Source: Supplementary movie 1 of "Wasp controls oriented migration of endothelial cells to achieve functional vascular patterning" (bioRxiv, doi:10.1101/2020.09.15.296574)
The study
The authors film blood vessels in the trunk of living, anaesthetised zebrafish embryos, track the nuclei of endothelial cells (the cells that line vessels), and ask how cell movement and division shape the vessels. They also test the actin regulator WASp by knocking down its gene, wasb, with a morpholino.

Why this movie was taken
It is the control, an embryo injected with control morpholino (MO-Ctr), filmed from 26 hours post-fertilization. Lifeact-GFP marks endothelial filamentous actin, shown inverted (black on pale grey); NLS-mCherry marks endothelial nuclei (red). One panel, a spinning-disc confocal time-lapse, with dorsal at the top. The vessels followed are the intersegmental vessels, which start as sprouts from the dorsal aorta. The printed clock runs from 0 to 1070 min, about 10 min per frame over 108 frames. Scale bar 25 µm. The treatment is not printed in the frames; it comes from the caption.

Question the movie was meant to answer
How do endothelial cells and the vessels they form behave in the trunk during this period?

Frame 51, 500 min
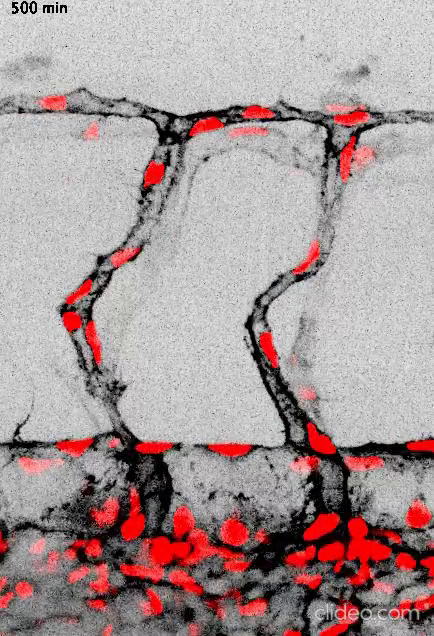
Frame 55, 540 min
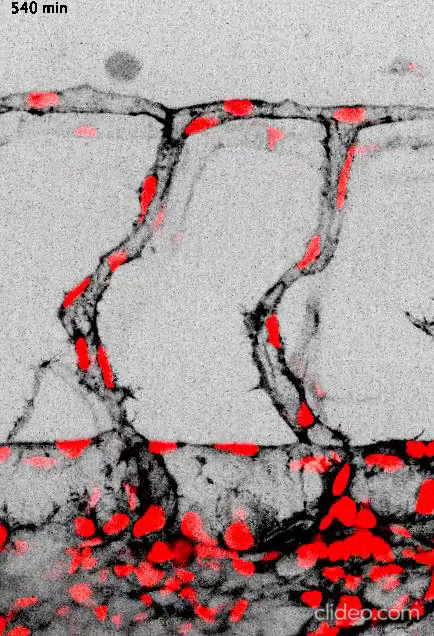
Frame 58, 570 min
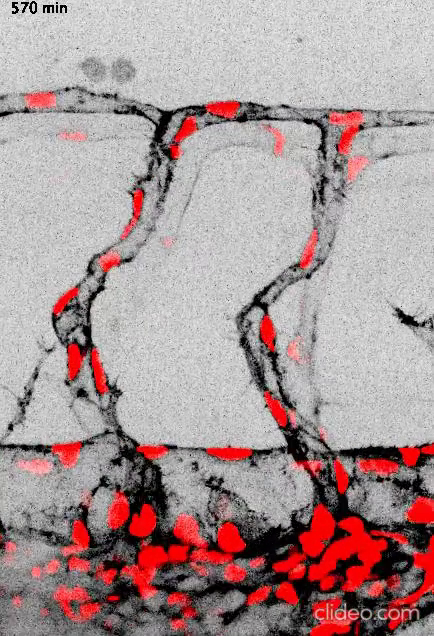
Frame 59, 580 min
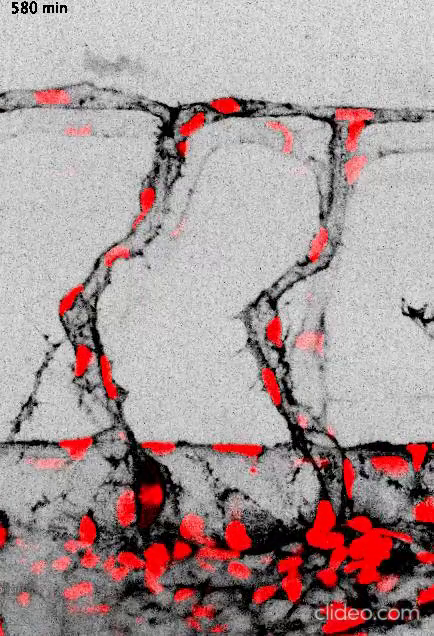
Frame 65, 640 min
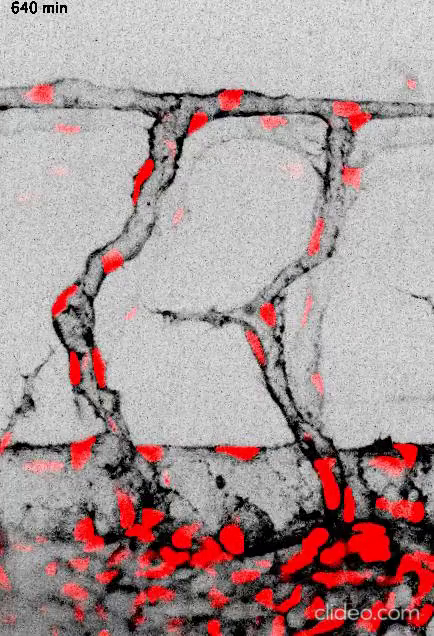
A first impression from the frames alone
Nuclei of the two vessels take opposite directions, possibly reading out opposite flow. Seen: around 480-540 min nuclei in both vessels tend ventrally. First-vessel nuclei then settle, while those in the second vessel move dorsally from about 570 to 790 min and slip ventrally again near 890 min, when its lower segment is missing. Known: endothelial cells can migrate against flow, which would be ventral in an artery-fed vessel and dorsal in one draining to the vein. Inference: the second vessel's turn may mark the time its flow reversed, and the later slip the loss of flow. Flow is not visible, and crowding or respacing after division could also explain the movements.

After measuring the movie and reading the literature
Artery and vein cells did not simply diverge
In one control zebrafish embryo, the cells of a future artery and a future vein moved in opposite directions only in the lower halves of the vessels; in the upper halves all three trackable nuclei ended up moving upward, so the pattern does not read out opposite blood flow.

Tests that would decide the flow idea (flow direction, Golgi polarity, stopping the heart) cannot be run on this movie. What can be tested is the pattern of movement, and it comes out against the finding as written.

I detected nuclei in all frames and corrected for growth using aorta roof, myoseptum kink and DLAV; the first two hardly move, and the DLAV rises about 12 µm between frames 49 and 89.

Opposition is seen only in the lower halves: 2 of 2 artery nuclei go ventral and 2 of 2 vein nuclei dorsal, one of them entering the lateral sprout. In the upper halves, where the finding places it, 3 of 3 tracked nuclei go dorsal between frames 57 and 82, two in the artery and one in the vein. One artery nucleus enters from the DLAV at about 450 min, descends at 11-13 µm/h, turns at about 560 min and is back at its starting relative height by about 810 min, unbroken through the turn. The vein's upper nuclei were not descending at 480-540 min; only its kink nucleus was. Dorsal movement begins at different times in different cells, over at least 2.3 h.

The 'slip' near 890 min is mostly a change in which nucleus is present. Two nuclei lie in the upper vein until frame 89; at frame 90 one is gone, a red body appears lower and vanishes by frame 92, and nuclear signal falls from 73 to 43 units. Death, displacement and loss of focus cannot be separated.

Against my reading: these are few nuclei in one embryo; the vein's kink nucleus does turn, and all three vein nuclei rise, as flow against their direction would predict; the artery nucleus's return exceeds passive stretch. Flow may therefore contribute in the vein. Respacing is inference. One wasb morphant also shows an artery nucleus changing direction.

The paper already owns the true part: Figure 1A shows these vessels labelled artery and vein, and Figure 1B plots opposite mean velocities at 34-38 hpf. Figure 4B marks a control artery cell turning ventral by 36 h, with no image between 36 and 44 h. Migration against flow in new veins is published (PMC6294260), as is polarity difference before venous connection (PMC6737902). Lowering shear about threefold leaves the divergence (PMC8918813), though flow direction was not changed there.

What remains is one artery nucleus that came in and went most of the way back. Figure 1B's artery mean also turns slightly positive after 39 hpf. It is a footnote, and I score it low.

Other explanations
(1) Vessel-2 flow reversal times the turn (the finding): about 10%. For: published upstream migration in veins; all 3 vein nuclei rise. Against: artery's upper nuclei also rise, onsets are not shared, the vein's upper nuclei were not ventral at 480-540 min; flow unseen. (2) Flow or Notch/polarity pre-pattern as contributors to the lower-half opposition: about 50%, overlapping the best explanation; supported in print, untestable here. (3) Passive growth as sole cause: rejected; a nucleus held at 1.2 would rise about 8 px, the artery's second rose about 67 px. (4) The 890-min event: a nucleus lost, swept off or out of focus about 65%; a fast downward jump with the pale nucleus lost about 25%; gradual slide after flow loss about 10%. (5) Lymphatic precursor behaviour of the one cell entering the lateral sprout: about 50%, no marker.

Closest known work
Nearest: PMC8918813 (opened), the published version: same divergence, and gata1 morphants with about threefold lower shear still show it (vein cells about 3 µm/h). Shear was lowered, not removed, and flow direction was kept, so this weakens but does not refute a flow cue. PMC6294260 (opened): cells in newly venous vessels migrate against flow; arterial cells hardly move; reduced flow left dorsal parts of veins arterial. This is the finding's mechanism. PMC6737902 (opened): polarity against flow, ventral in arteries and dorsal in veins, with differences before venous connection. Left as new: one artery nucleus that enters from the DLAV and returns most of the way. PMC3795766, PMC8205915: seen in search only.

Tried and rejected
Drift: aorta and kink steady. Growth: corrected with three landmarks; movements persist. The first automatic DLAV trace jumped and was replaced by a hand-seeded one. The automatic track joined two vein nuclei across frames 85-92, giving a false smooth slip; frame views exposed it. The artery's lower pair may swap; both end ventral. The vein's sprout track merges with the kink nucleus after frame 89 and was not used beyond frame 78. Positive control: early dorsal tip-cell movement is recovered in a check.

